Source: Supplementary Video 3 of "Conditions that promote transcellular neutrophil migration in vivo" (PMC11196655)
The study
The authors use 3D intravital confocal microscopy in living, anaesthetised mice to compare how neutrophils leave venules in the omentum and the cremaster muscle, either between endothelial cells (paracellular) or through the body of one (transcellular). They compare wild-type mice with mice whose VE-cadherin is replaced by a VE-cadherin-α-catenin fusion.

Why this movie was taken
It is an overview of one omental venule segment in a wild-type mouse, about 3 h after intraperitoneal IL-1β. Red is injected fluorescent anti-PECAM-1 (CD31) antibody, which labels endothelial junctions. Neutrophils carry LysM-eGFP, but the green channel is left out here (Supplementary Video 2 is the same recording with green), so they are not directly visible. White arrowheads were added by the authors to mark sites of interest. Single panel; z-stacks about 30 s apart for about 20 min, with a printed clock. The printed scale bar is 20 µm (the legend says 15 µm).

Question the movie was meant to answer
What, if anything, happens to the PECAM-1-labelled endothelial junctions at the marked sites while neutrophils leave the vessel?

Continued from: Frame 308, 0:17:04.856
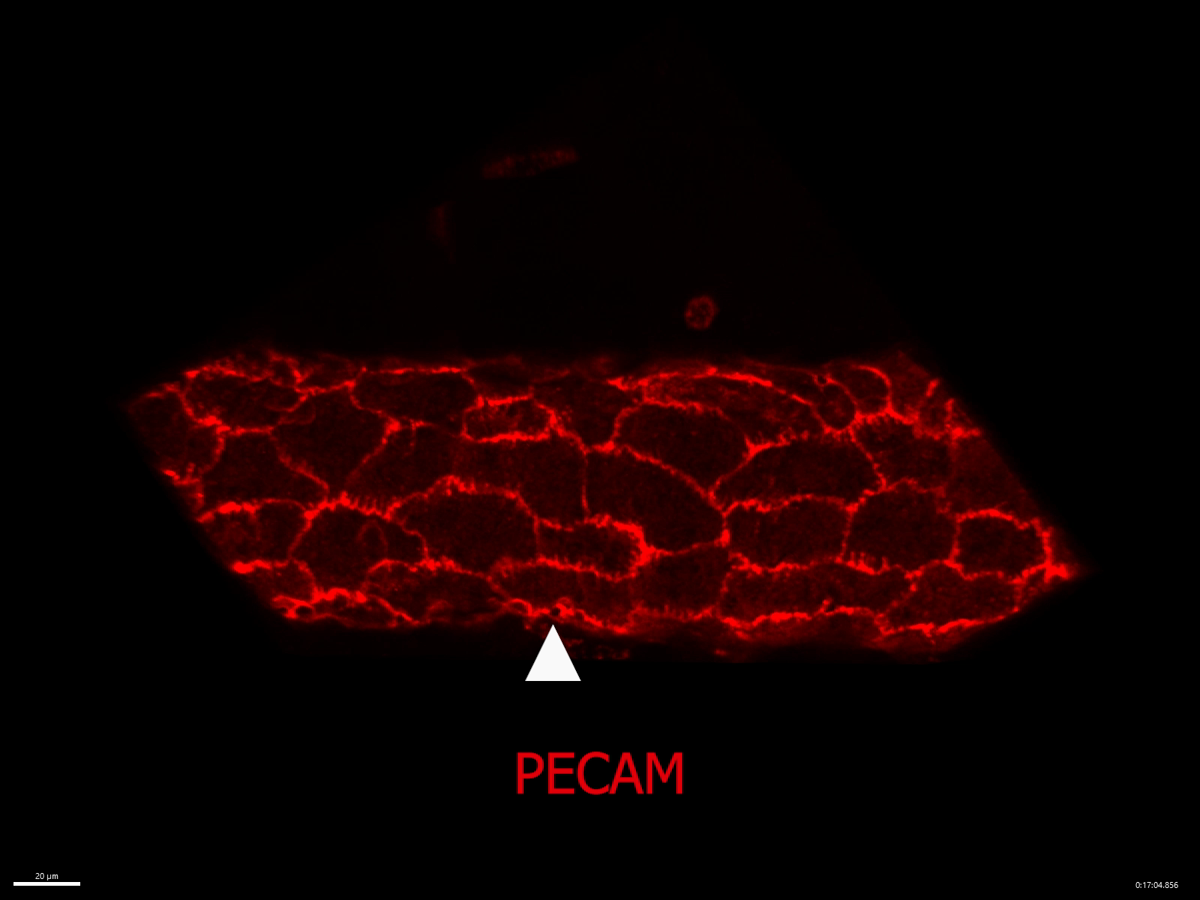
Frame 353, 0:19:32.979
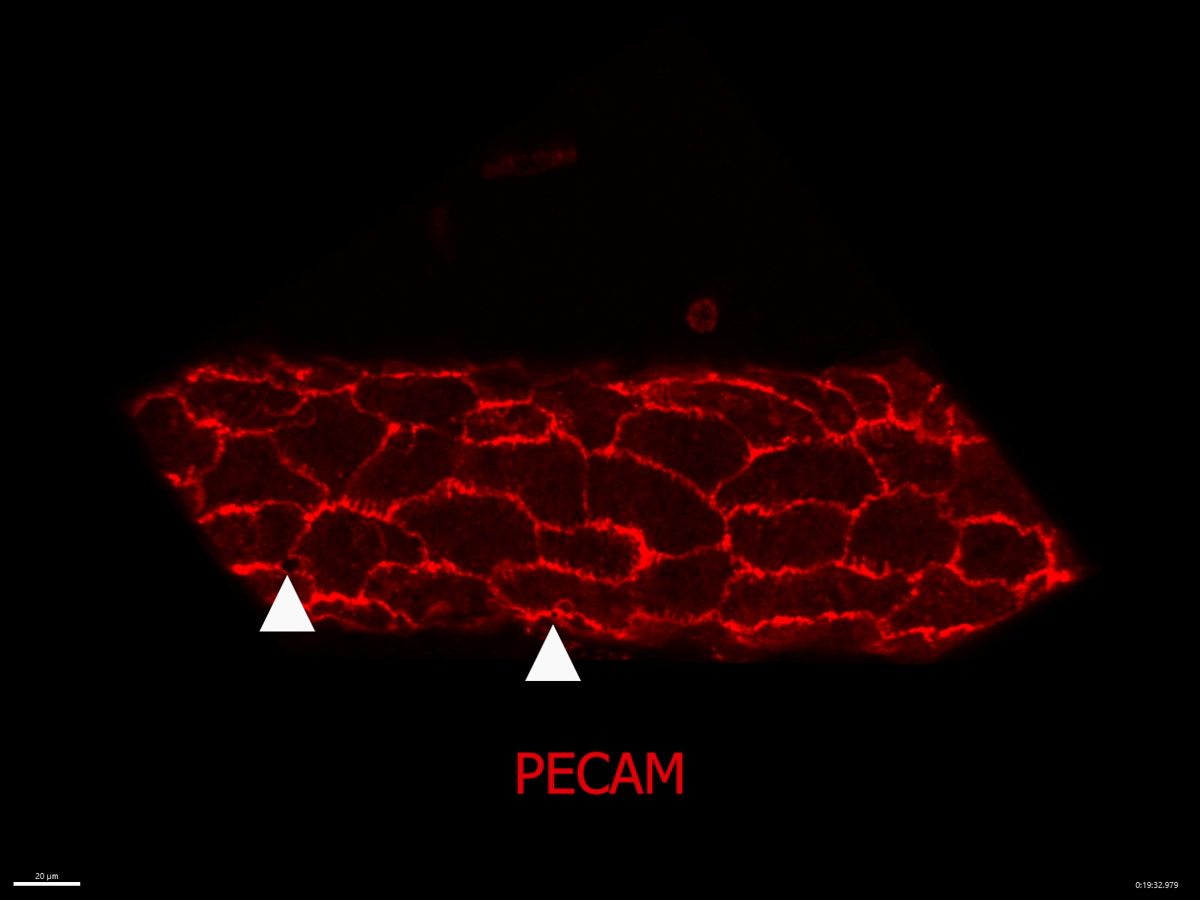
The endothelium opens a fresh exit at a corner where several cell borders meet, near the left end of the vessel. PECAM-1 lines still converge there at 17:04. A dark PECAM-poor spot appears by about 18:05 and becomes a distinct hole, about 4 µm wide, that is still open at 19:32. A multicellular corner favours paracellular passage; neutrophils and monocytes have been reported to prefer tricellular contacts in cultured endothelium, and leukocytes also cross them in the cremaster (PMC8121105). The companion version shows GFP signal at this hole, which supports a neutrophil as the cause.

At the lower border, the reopened pore shrinks again to a faint dot, so that contact is resealing but not yet fully closed. The PECAM-1 arch inside the left-hand cell briefly closes into an oval outline about 9 by 13 µm, the size of a spread neutrophil, then fades along most of its length. Its interior is as bright as the rest of the cell, which argues against a transcellular pore. The earlier left-hand exits below it stay sealed. A small unmarked hole opens in the border at the lower edge of the vessel, so exits continue to appear one by one after about 20 minutes while nearly all other borders keep their pattern.

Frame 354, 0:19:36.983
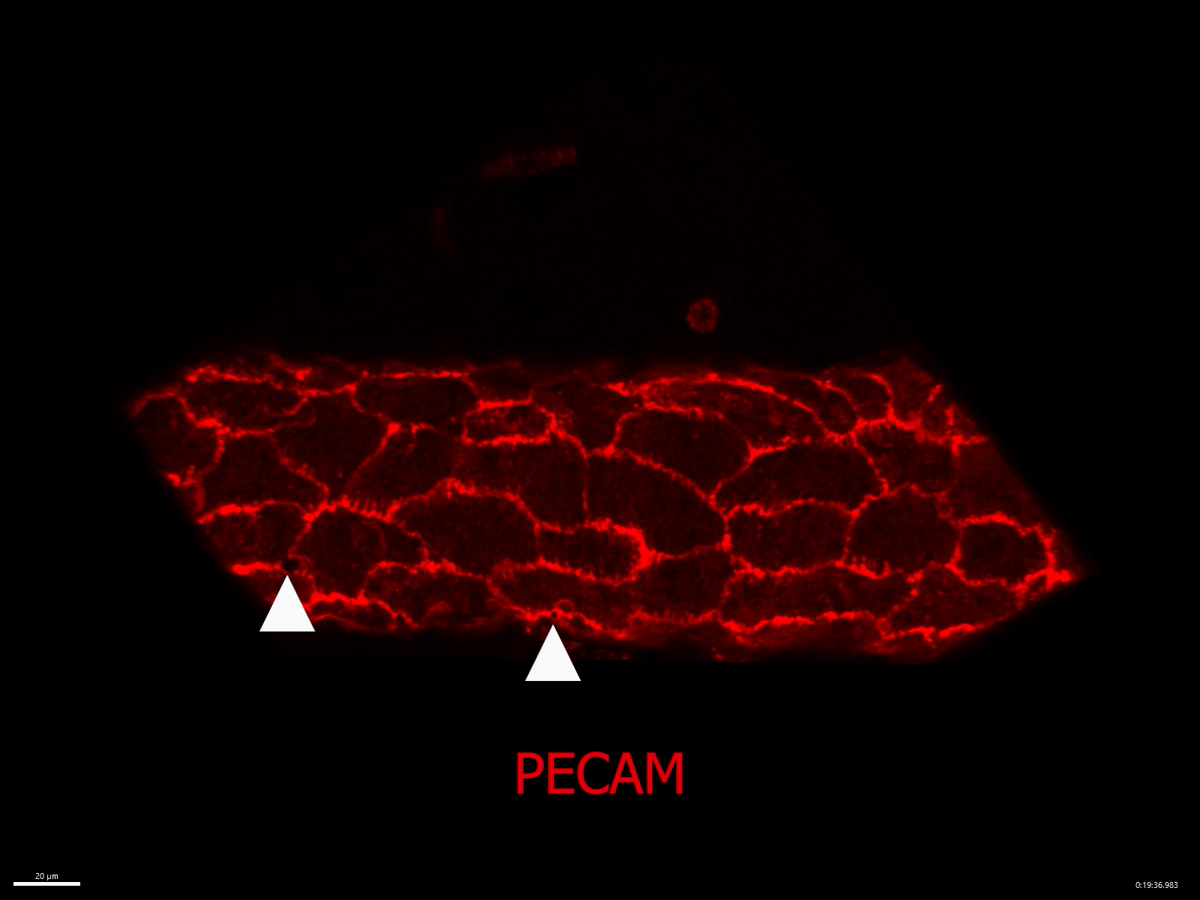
The endothelium does not visibly change over these 4 seconds: the hole at the multicellular corner and the faint, nearly closed pore at the lower border both look the same, and every other contact keeps its pattern. Because stacks are about 30 s apart, this is the same stack shown again, so it cannot tell us whether either pore is stable, widening or closing.

The monolayer therefore ends this stretch with the corner exit wide open, a small hole at the lower edge and the most-used exit almost sealed. Over the whole recording, most openings lie in or beside junctions, and most close within minutes as PECAM-1 returns to the border. That favours paracellular passage with junctional membrane pushed aside and then recovered, and the authors classify the marked events as paracellular. PECAM-1 alone cannot count crossings or exclude a transcellular route close to a border.

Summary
This venule's endothelium forms a barrier of PECAM-1-bordered cells that opens at small, separate sites, presumably as neutrophils stimulated by IL-1β push through and displace junctional membrane. A gap is already present at the lower border at 0:00, a slit cuts the leftmost border from about 0:30 until 9:35, and an unmarked contact in the upper right opens from about 2:05 to 4 µm at 5:04 and nearly reseals by 7:28. By then, two PECAM-1-rimmed pores lie side by side at the lower border. The right one closes by about 11:08. The left contracts by 14:32, reopens by about 16:00 and is almost closed at the end. An upper-left pore closes by 9:24. Near the lower left, a first gap closes at about 7 min as a neighbouring hole opens, which lasts until about 15:30; just above, a 3-4 µm pore opens from 12:13 and seals by about 16:30. A new hole appears at a multicellular corner by about 18:05 and stays open. Faint PECAM-1 arches spread into the cells beside several pores as they shrink. Most surrounding borders keep their pattern, so the endothelium appears to yield locally and recover without general retraction.

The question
The movie answers most of this. At most marked sites, PECAM-1 parts into a round gap about 2–4 µm wide, often with a PECAM-1 rim; the leftmost shows a slit instead. The pair at 7:28, the lower-border and lower-left pores at 11:40, the upper left-hand pore at 13:20 and the corner hole at 19:32 show this best. Most gaps close within minutes as PECAM-1 returns (9:24, 11:08, 15:30, 16:30), which favours displacement over destruction. Most lie in or beside borders, favouring paracellular exit, and the authors label the arrowed events paracellular. The companion version shows GFP-positive cells at these openings, but not in the unmarked upper right hole, so not every gap need be a neutrophil's exit. PECAM-1 alone cannot count crossings or exclude transcellular pores close to a border, and two openings besides the nearly closed lower-border pore remain at the end.

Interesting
First, the lower border opens repeatedly and carries two pores about 9 µm apart. It may be a lasting exit hotspot, primed by earlier crossings or local chemokine. In cultured endothelium, a first wave of neutrophils promotes the transmigration of a second (PMC10407253). The reopening is clear; the cause is uncertain. Following individual neutrophils alongside VE-cadherin and chemokine labels would test this.

Second, the lower-border pore stays open for roughly 14 minutes, while its neighbour closes after about 5. A single paracellular crossing in TNF-treated cremaster takes about 6 minutes (PMC6303217), so occupancy by one stalled or several successive neutrophils seems more likely than slow repair, with moderate confidence. Timing neutrophil departure against PECAM-1 return, with endothelial actin labelled, would separate these.

Third, PECAM-1 arches grow into the endothelial cell beside several pores and outlast them: at the upper left from about 8:10, at the right-hand lower pore until 11:40, and in a left-hand cell, where one becomes a 9 by 13 µm oval at about 17:35. GFP-positive cells lie inside these outlines in the companion version. They probably mark neutrophils squeezed beneath the endothelium after crossing, with moderate confidence. PECAM-1-rich endothelial protrusions that surround adherent neutrophils (PMC8437435) are the main alternative. Viewing the unmarked stack with its neutrophil channel in cross-section would show on which side of the endothelium each cell lies.

